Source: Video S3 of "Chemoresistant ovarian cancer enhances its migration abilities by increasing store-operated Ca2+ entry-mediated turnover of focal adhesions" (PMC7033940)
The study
The authors work with the human ovarian carcinoma line IGROV1 and with sublines made drug-resistant by stepwise increases in drug dose. They examine focal adhesions (protein assemblies that link the actin cytoskeleton to the extracellular matrix), cell migration and store-operated calcium entry in these cells.

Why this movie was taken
It is one of a set of three, covering parental cells (WT), cisplatin-resistant cells (CP) and, here, cells resistant to SR-T100 (SRT), a Solanum incanum extract containing solamargine. No inhibitor is mentioned for this movie. Live cells were transiently transfected with EGFP-tagged vinculin, a focal adhesion protein, and filmed by total internal reflection fluorescence microscopy, which shows only fluorescence within about 200 nm of the cell's lower membrane. Single greyscale panel; brighter means more EGFP-vinculin signal near the substrate. One frame every 30 s for about 1 h (120 frames); the printed clock is minutes:seconds. Scale bar 20 µm.

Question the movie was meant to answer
How do vinculin-labelled focal adhesions behave over an hour in SR-T100-resistant cells, and do they appear, persist or disappear, for comparison with the other two lines?

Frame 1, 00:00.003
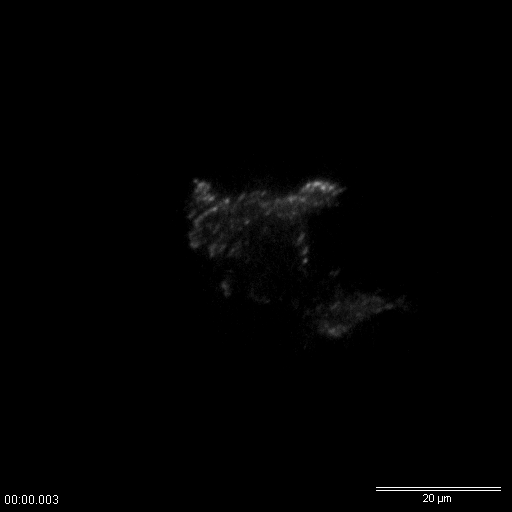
Focal adhesions are the cell's footholds. Integrins grip the matrix outside and talin links them to actin. Known from other cells: some vinculin joins talin under minimal load, then accumulates faster in adhesions that mature as traction rises (PMC8009661), so vinculin suggests load without measuring it. Small adhesions form beneath a protruding edge, grow if they bear load, and are dismantled by routes that include calpain cleavage of talin (PMC3319578) and microtubule-triggered bursts of contractility (PMC11217342). In osteosarcoma cells, forced store-operated calcium entry raised calpain activity and sped adhesion turnover, yet slowed migration (PMC8745645). Cells must both build and release adhesions to move, so the next hour tests whether this SR-T100-resistant cell turns its footholds over or holds them.

At the start, the cell is attached mainly around its periphery. EGFP-vinculin gathers in short streaks, roughly 1–3 µm long and mostly sharing one slant, along one broad side, suggesting that stress fibres pull on them along a common axis. A longer curved band lies near one corner, and a few separate plaques mark another margin. The cell's middle is nearly dark, so it holds little vinculin near the substrate or sits above the TIRF layer. A more diffuse patch with a tapering tip lies apart; it is probably another lobe of this cell, though a neighbour is possible. One frame cannot show which edge advances.

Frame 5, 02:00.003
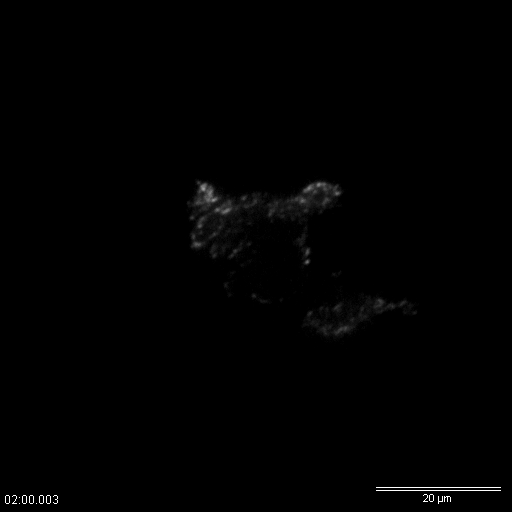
The cell is remodelling its footholds one by one, losing vinculin at some sites while recruiting it at others. Along the margin below the slanted streaks, one plaque fades stepwise over two minutes to a few faint specks, while a thin arc of small puncta emerges along the cell's dim lower rim. On the opposite margin, the uppermost of three plaques weakens but its two neighbours persist, so stability differs between adhesions only a micron or two apart. Near the corner, the long curved band breaks into shorter spots. Falling load on individual stress fibres, or local disassembly, could release vinculin this way; the movie shows neither tension nor calcium.

In the separate lobe, vinculin gathers into a streak along the outer rim by one minute, then dims, and puncta mark its tapering tip. The early loss of haze may partly reflect focus settling or bleaching, but that would not explain neighbouring plaques diverging. The cell outline barely moves, so this is turnover without clear migration.

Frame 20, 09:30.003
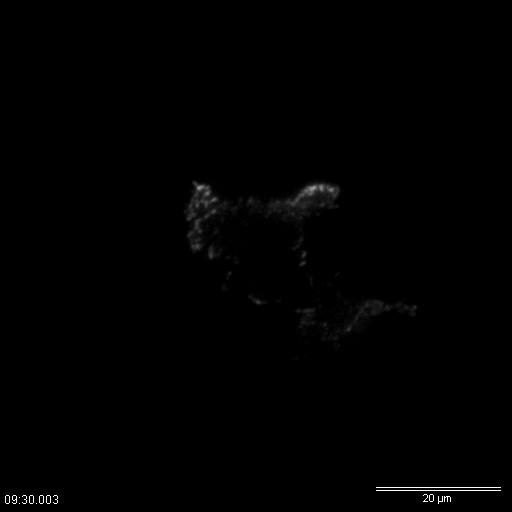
The cell is shifting its grip outward, losing inner adhesions while keeping or building those at its edges. Most of the slanted streaks set back from the broad side fade by about 4:30. Meanwhile vinculin at the outermost point of that margin roughly doubles between 4:00 and 6:30 into a cluster, then falls back by 8:30, so this is a local build-up and release rather than focus. Inner adhesions may have disassembled as their stress fibres lost load, which TIRF cannot show. The two plaques on the opposite margin last the whole 7.5 minutes. Below the slanted streaks, the plaque that had faded regains vinculin by 6:30 and is mostly lost again by 9:30, so a site can be reused within minutes. Along the lower rim, scattered puncta give way to one short streak, consistent with a small adhesion maturing. At the corner, vinculin lines the outer edge as an arc of short spots.

The separate lobe changes most. Its rounded lower rim dissolves between about 5:00 and 6:00, and from 5:30 a new streak forms at its inner end and persists. By 9:30 a thin, straight streak lies within it, and faint specks appear 2–4 µm beyond the old rim, probably tentative contacts under a spreading edge.

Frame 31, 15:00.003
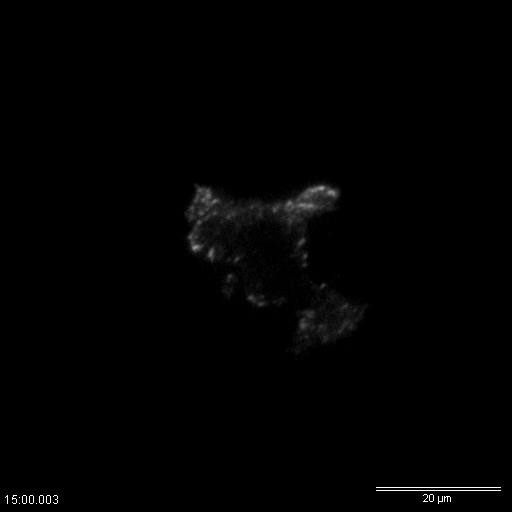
The separate lobe lets go of its tapering tip and pulls its grip inward. The tip is still attached at 11:30, but its vinculin fades at 12:00 and most is gone by 13:00, leaving the lobe's adherent edge about 8 µm closer in. The straight streak leading toward the tip is lost over the same minute or so, which suggests that the two shared load along one actin bundle. Contractile pull probably broke the anchorage, or the tip's adhesions disassembled first; TIRF cannot tell true retraction from the tip lifting off the glass.

The release is local. The lobe's inner adhesions remain, and the specks beyond its old rim strengthen by 11:30–12:00, then weaken, so those contacts do not clearly mature. In the main body, the two long-lived plaques persist and the one above them regains vinculin. The lower-rim streak gains neighbouring spots, and a spot gathers between body and lobe from about 10:00–10:30 and strengthens by 15:00. The 15:00 frame is brighter throughout, so its extra haze is not evidence of recruitment.

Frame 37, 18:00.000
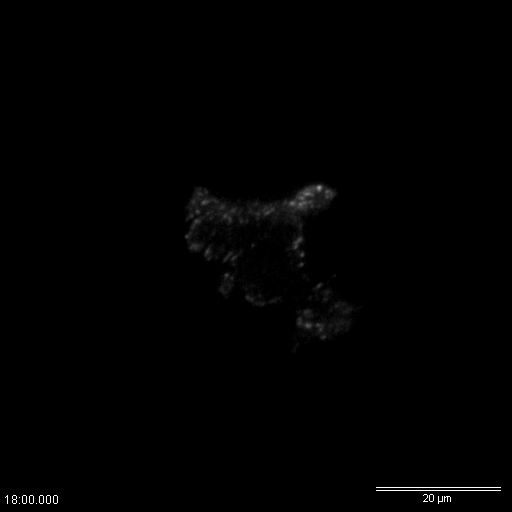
The cell keeps its overall stance but rebuilds individual footholds, and the separate lobe rounds up. Along the margin below the original slanted streaks, one plaque gains vinculin until about 15:30–16:00, then loses about half of it by 17:00. Over the same time, a neighbouring spot 3–4 µm further along gives way to two or three narrow, parallel streaks. Load has possibly passed to adjacent actin bundles, though local disassembly and fresh assembly side by side would look the same. From 16:30, short streaks also line up behind the broad side, so the earlier loss of inner adhesions there was not one-way. The corner at the far end of that side, away from the corner patch, loses about half its vinculin by 18:00, more than the general dimming, so its grip is weakening.

The opposite margin still holds its row of plaques, which supports long-lived anchorage at that site. In the separate lobe, the outer edge where the tip was draws in by a further 2 µm or so, while the inner adhesions persist and condense, consistent with continued contraction toward them. The spot between body and lobe lengthens, and from 16:30 a thin process shows beyond it, perhaps a filopodium or retraction fibre.

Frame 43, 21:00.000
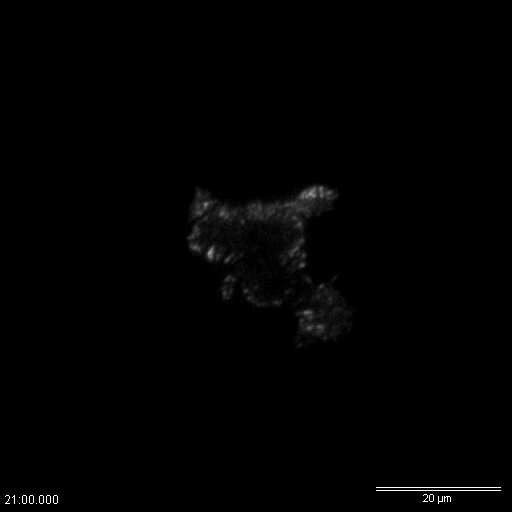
The cell is reinforcing selected footholds while its outline stays nearly fixed. Along the margin below the original slanted streaks, one slim adhesion gathers vinculin from about 19:00–19:30, is clearly the strongest there by 20:00, and holds that level to 21:00. Its neighbours 2–4 µm away do not brighten to match, so this is local recruitment rather than focus. Probably one actin bundle has taken more load, stretching talin and exposing more vinculin-binding sites.

The opposite margin's long-lived row is less static than it looked. From about 19:30 its distinct plaques lose their tidy line, and by 20:30–21:00 slanted streaks reach 1–3 µm inward behind them. Adhesions may be elongating along inward-pulling actin, or new ones assembling behind; the site stays anchored while its components change.

In the separate lobe, inner spots resolve into two short, roughly parallel streaks, consistent with maturation under a shared pull. The thin process persists, and the lower-rim arc changes little.

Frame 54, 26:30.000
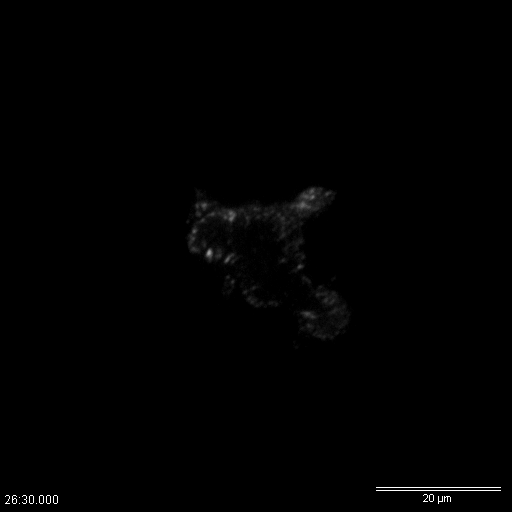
The cell assembles and dismantles an adhesion within minutes, while nearby footholds hold. On the opposite margin, the inward-reaching vinculin streaks join by 23:00 into one straight streak about 4–5 µm long, as if elongating along a single actin bundle. The streak then shortens and splits from 24:00, leaving only scattered specks by 26:30. The plaque at its lower end outlasts it and weakens last. Lost tension, overload or severing of the talin–actin link could produce this, but none is visible.

Along the margin below the original slanted streaks, the dominant adhesion loses about half its vinculin by 22:00, a neighbour matches it at 23:00, and the first leads again by 24:00. Reinforcement there is therefore less lasting than I suggested, possibly because load shifts among parallel bundles. The broad side's far corner keeps thinning: by 26:30 it holds about half the vinculin it had at 21:00, and only a few spots remain there.

In the separate lobe, one of the paired inner streaks is lost by 22:00 while the other persists. By 26:30 the thin process is mostly gone and puncta line the lobe's rim, possibly new contacts; its footprint barely shifts.

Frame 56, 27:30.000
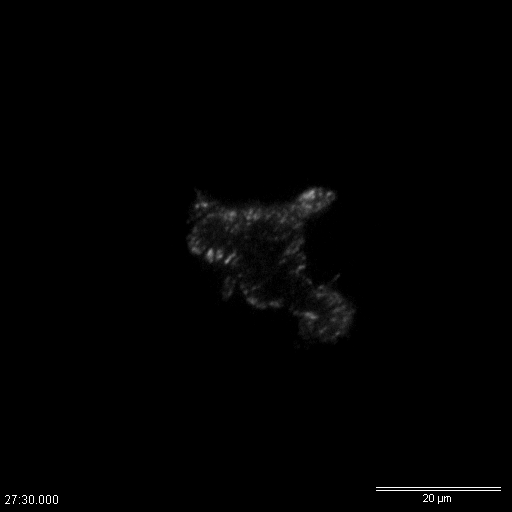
The cell redistributes its grip among neighbouring footholds, while the separate lobe's rim contacts become more organised. Along the margin below the original slanted streaks, the dominant adhesion loses its lead by 27:30 as the faint one beside it gains nearly threefold, leaving three slim adhesions of more similar strength. This fits load being shared among parallel actin bundles; signal roughly doubles across the cell from 26:30, but a general gain would not even them out. On the opposite margin, slanted streaks reappear near where the long streak broke up, suggesting that the site can still rebuild adhesions, though better focus may make them look stronger.

In the separate lobe, the rim puncta give way to short, mostly parallel streaks, as if some contacts are aligning under tension. The outer rim lies at most 1 µm further out; with the general brightening this may be membrane coming into view rather than spreading. The thin process returns as a line about 2–3 µm long, so its earlier loss was temporary; regrowth or settling back onto the glass could explain it. The persistent inner streak still anchors the lobe.

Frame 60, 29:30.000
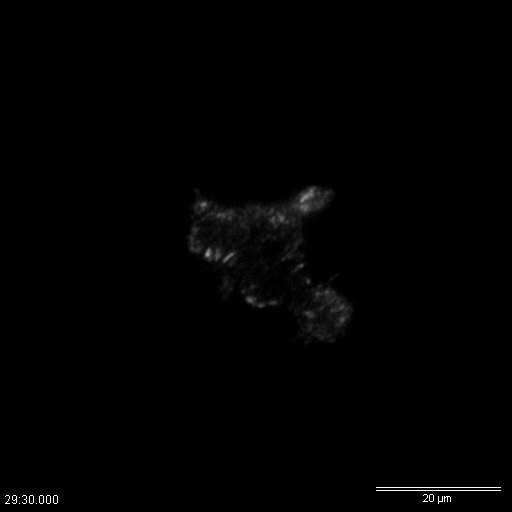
The cell keeps its strongest footholds while the separate lobe's rim contacts lose their order. In the lobe, vinculin is strong in the slanted streaks behind the outer rim at 28:00–28:30, then these break into spots and haze by 29:00–29:30. The young contacts may have failed to hold and come apart, but the signal falls by about a third over the same time, so defocus could also blur them. The rim sits no further out than before. The inner streak dims by about as much as the cell as a whole and stays in place, so it gives no sign of letting go.

Focus alone would not explain the main body's uneven response. Along the margin below the original slanted streaks, the middle of the three slim adhesions loses about 40% of its vinculin from 28:00 to 29:30, while one beside it does not weaken and the other, a narrow streak 2–2.5 µm long, loses much less, consistent with steady pull along their bundles. On the opposite margin, vinculin thins to faint lines, but a short streak at the lower end persists. The lower-rim arc also holds.

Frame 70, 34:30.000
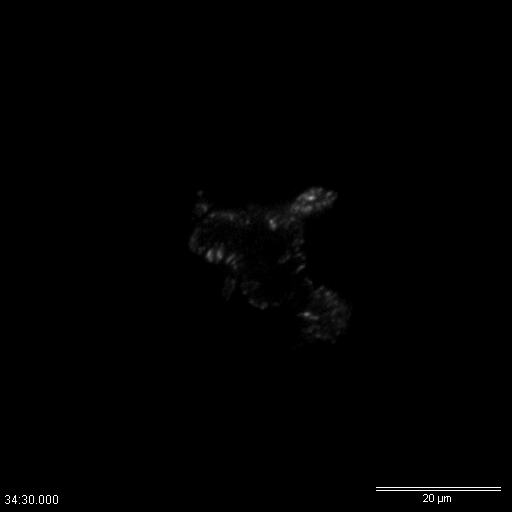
The cell strengthens two inner footholds, one in the separate lobe and one behind the corner patch, as the broad side's far corner lets go. In the lobe, vinculin at the inner streak is lowest at 30:00, then more than doubles by 34:30, when the streak is about 2–3 µm long and the lobe's strongest adhesion even though signal falls elsewhere. The site recruits vinculin in place, probably where an actin bundle still pulls toward the main body. On the body side of the corner patch, vinculin condenses into a single compact focus by 33:00–34:30. The thin process beyond the lobe is lost after 32:00.

The far corner, thinning for many minutes, holds less than half its 30:00 vinculin by 34:30, a release greater than the general dimming. The lower-rim arc also looks much weaker by 34:30, but mostly in step with the whole cell, so local disassembly is not shown there. Along the margin below the original slanted streaks, the middle adhesion recovers by 31:00–32:00, and the narrow streak beside it stays strong to 34:00 before dimming. On the opposite margin, an inward streak forms by 31:00 and fades, while the lower-end streak endures.

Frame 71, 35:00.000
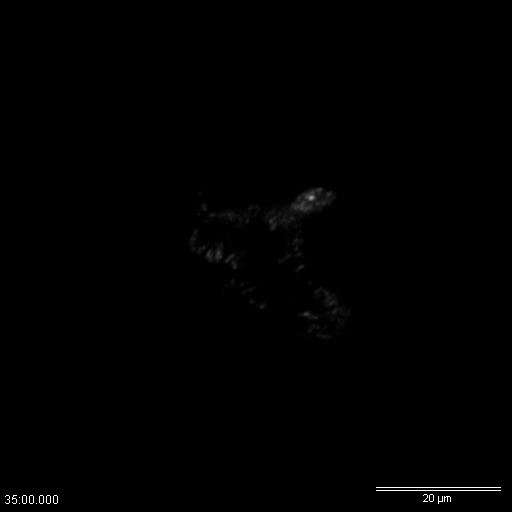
The cell keeps the same main footholds over this half minute, with no clear assembly or release. EGFP-vinculin dims by about half over most of the cell, and the diffuse haze falls along with the adhesions. A loss this broad and fast is more likely a focus shift, or membrane lifting slightly from the glass, than coordinated disassembly.

The slim adhesions along the main body's margin stay in place, as does the short lower-end streak on the opposite margin. The separate lobe's inner streak also persists, supporting its role as an anchor, while the fading haze makes short streaks near the lobe's rim easier to distinguish without showing that they are new. The corner patch dims least, by about a quarter, and a small focus of vinculin within it stays strong, so the dimming is not uniform; that patch may lie closer to the glass or at a different height. The focus on the body side of that region weakens like the rest of the cell, so one frame cannot show vinculin loss there. A piece of the lower-rim arc stays visible and dims with its surroundings.

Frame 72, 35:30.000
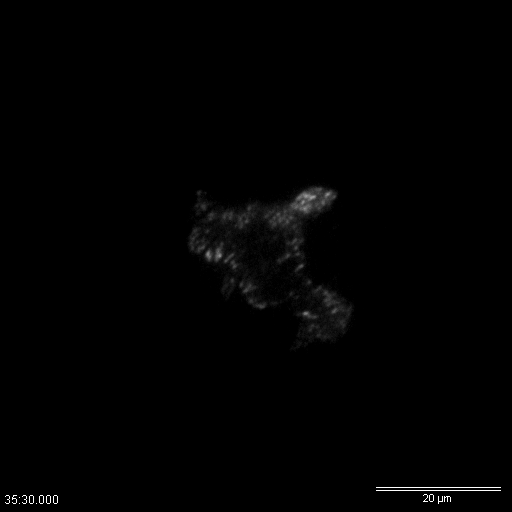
The cell still holds most of the same footholds, and the vinculin that seemed lost is back within 30 s. Adhesions and diffuse haze brighten together across the body and lobe, beyond their level before the dimming. Simultaneous recruitment everywhere is unlikely, so the lower membrane has probably returned to focus or settled closer to the glass. This supports reading the 35:00 dimming as optical.

The slim adhesions along the main body's margin, the short lower-end streak opposite and the lobe's inner streak all keep their positions and slant, as expected if their actin bundles kept pulling throughout. The lower-rim arc reappears over much of its length. The exception is the compact focus on the body side of the corner patch: despite the general recovery, only a loose cluster of weaker spots stands there, so that adhesion has probably dispersed. A few faint spots remain at the broad side's far corner.

A faint tapering process shows again beyond the lobe; regrowth or renewed contact with the glass could explain it. The lobe's outer rim shows no clear advance.

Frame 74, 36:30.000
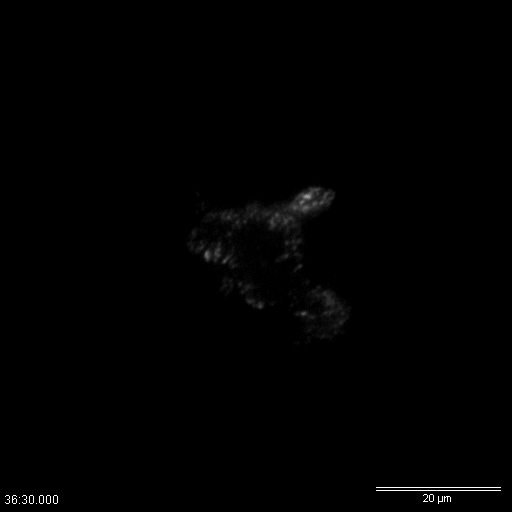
The cell gives up the last of its grip at the broad side's far corner while shifting vinculin slightly among its main footholds. That corner still holds a few spots at 35:30–36:00, but by 36:30 they are almost gone, a far larger loss than the general dimming; local disassembly or the corner lifting off the glass could explain it. Along the main body's margin, two adjacent slim adhesions are similar at 35:30. By 36:30 one leads while the other dims and looks fragmented, and the narrow streak beside them stays distinct. Uneven loss over a few microns suggests that load or local disassembly differs between bundles, not focus alone.

In the separate lobe, a short streak near the outer rim is distinct at 36:00 but is lost in haze by 36:30, so it shows no lasting maturation. The inner streak weakens but holds its place, again the lobe's most durable anchor. The tapering process fades to specks, so its return was brief or it lies at the edge of the TIRF layer. The lower-end streak opposite and part of the lower-rim arc persist. Elsewhere the cell's outline barely moves.

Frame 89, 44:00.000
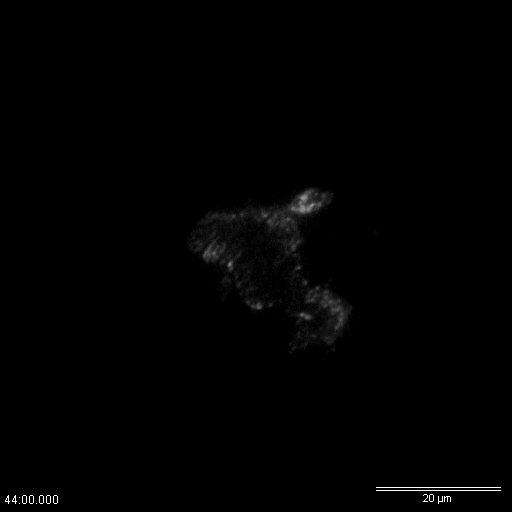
The cell is reorganising the separate lobe's grip, concentrating vinculin at its outer rim while a small extension holds at its inner lower corner. The lobe's haze gives way from 40:00 to a band of rim spots and short streaks, with a darker interior behind it, probably contacts assembling near the edge. The inner streak is strongest around 41:30 and still present at 44:00, so this anchor spans the change. From 40:00 a faint process reappears at the inner lower corner, and by 44:00 vinculin specks reach roughly 1–2 µm further than at 36:30. This return lasts longer than earlier ones and suggests slight local spreading.

The broad side's far corner is empty by 38:00 and stays empty as signal elsewhere recovers, so its release is complete. Along the main body's margin, the leading adhesion peaks near 38:00, then loses its lead. The narrow streak beside it gives way to a compact spot further along, and several slim parallel streaks are distinct by 44:00, consistent with load shifting between bundles. The opposite lower-end streak, long durable, weakens to a spot after 41:30. The dimming at 39:00 spared part of the corner patch but reversed within a minute, so it was probably focus.

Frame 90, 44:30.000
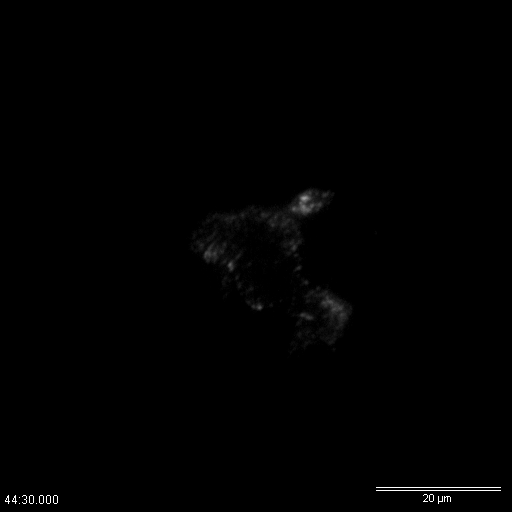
The cell holds its existing footholds through this half minute, with no clear assembly or release. EGFP-vinculin dims and blurs across body and lobe together, and the faint haze under the body's middle falls too. A change this broad and fast probably reflects focus or a slight lift of the lower membrane, as in the reversible dimming at 35:00.

The compact spot and slanted streaks along the main body's margin, the brightest part of the lower-rim arc and the lobe's inner streak all keep their positions, so those sites are probably still engaged with actin. The small extension at the lobe's inner lower corner also remains, though fainter, with no further spreading.

In the lobe, the rim's separate spots and streaks merge into haze, most noticeably along its lower outer part. Blur could account for this, but early contacts losing vinculin could look the same, so the rim band does not yet show that those contacts are maturing.

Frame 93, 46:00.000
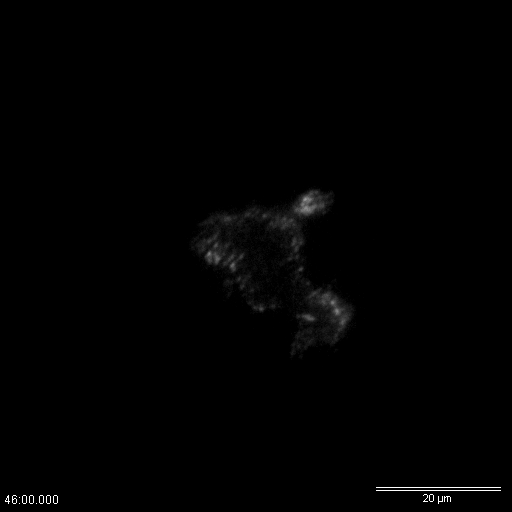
The cell is gathering vinculin into discrete footholds along the separate lobe's outer rim. The haze there gives way to a few brighter patches at 45:00–45:30, then to a row of compact spots by 46:00. Signal rises generally from 45:30, so better focus contributes, but the corner region's distinct spots blur over the same time, which a uniform focus gain would not explain. Integrin clusters near the rim are probably recruiting vinculin as they take load; they are still spots, so maturation is unproven. The rim itself does not advance.

The lobe's inner streak strengthens in place, so this anchor still holds. Around the inner lower corner, the small extension fills with faint vinculin and becomes continuous with the lobe, with little further reach, suggesting the membrane is settling closer to the glass.

Along the main body's margin, slim parallel streaks beside the compact spot become distinct from 45:00 and persist, consistent with pull along neighbouring actin bundles. The lower-rim arc holds.

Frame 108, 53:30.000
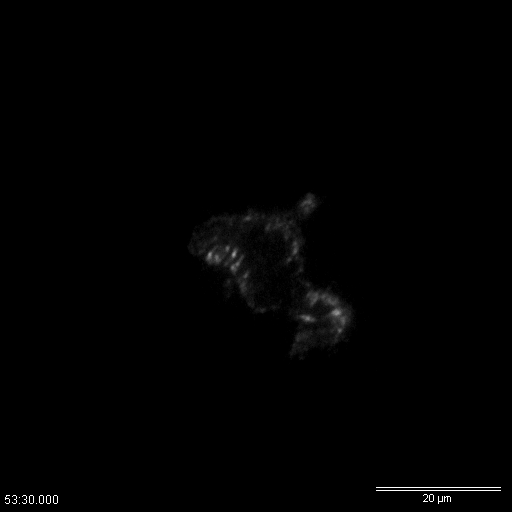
The cell is releasing its grip at the corner patch while reinforcing adhesions along the main body's margin. The patch loses vinculin gradually, most clearly after 50:00, and its outer edge draws back roughly 2 µm by 53:30. Streaks elsewhere sharpen, so focus alone cannot explain this; local disassembly, actomyosin retraction or membrane lifting off the glass could.

Along that margin, vinculin condenses by 50:00–51:00 into slim parallel streaks that extend toward the lower rim, as expected if several actin bundles pull on neighbouring adhesions. By 53:30 the streaks nearest the lower rim fade and the lower-rim arc is faint, but the main group persists, so reinforcement lasts only at some sites.

In the separate lobe, the inner streak holds again. Vinculin at the outer rim concentrates into a strong focus by 53:30, with weaker spots around it, probably as a few contacts take more load. The rim does not advance, and the inner lower extension neither grows nor retreats.

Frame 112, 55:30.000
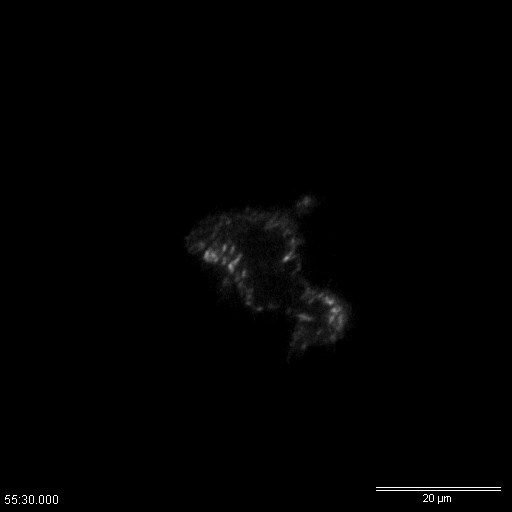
The cell concentrates vinculin into a new foothold on the opposite margin while spreading grip along the separate lobe's rim. On that margin, vinculin gathers at the lower end of a diffuse band from 54:30, forming a distinct slanted streak about 2 µm long by 55:30, while the band above thins. Neighbouring signal does not rise with it, so this is local recruitment, probably where one actin bundle has taken more load.

In the lobe, the single strong rim focus gives way to several spots and short streaks along the outer rim, so that focus did not become a dominant anchor. The inner streak weakens gradually but stays in place. A thin tip at the inner lower extension reaches about 1 µm further, faintly, without clear spreading.

Along the main body's other margin, the outermost adhesions merge into a broader plaque by 54:30, while the long slanted streak beside it endures. The corner patch keeps fading, supporting its gradual release.

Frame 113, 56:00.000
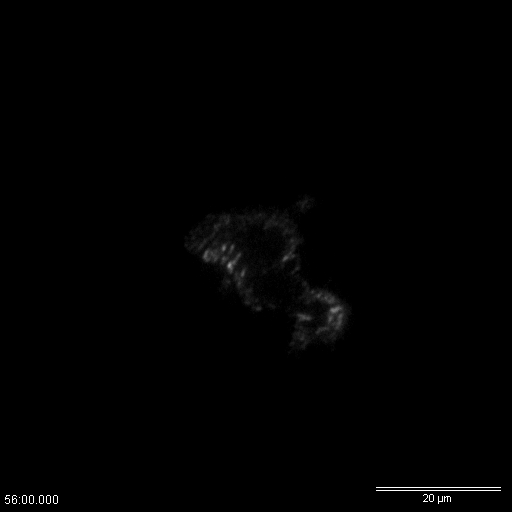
The cell keeps its main grip but adjusts individual contacts, most clearly in the separate lobe. EGFP-vinculin dims broadly within 30 s, so focus or slight membrane lift probably explains much of the loss. Against that fall, a faint spot inside the lobe's lower margin becomes a short curved streak about 2 µm long, and a spot on the outer rim becomes a compact bar while those just above it weaken. Vinculin is probably gathering where a few contacts take more load, but one frame cannot show that they are maturing.

The haze beside the new lower streak thins, leaving a notch next to the inner lower extension, whose thin tip is no longer distinct. Local retraction or lift could explain both, so the tip's added reach at 55:30 was not lasting spreading.

The lobe's inner streak and the main body's long slanted streak stay in place. The new foothold on the opposite margin loses about a quarter of its signal, the same fraction as the band above it and less than the cell as a whole, so its reinforcement holds.

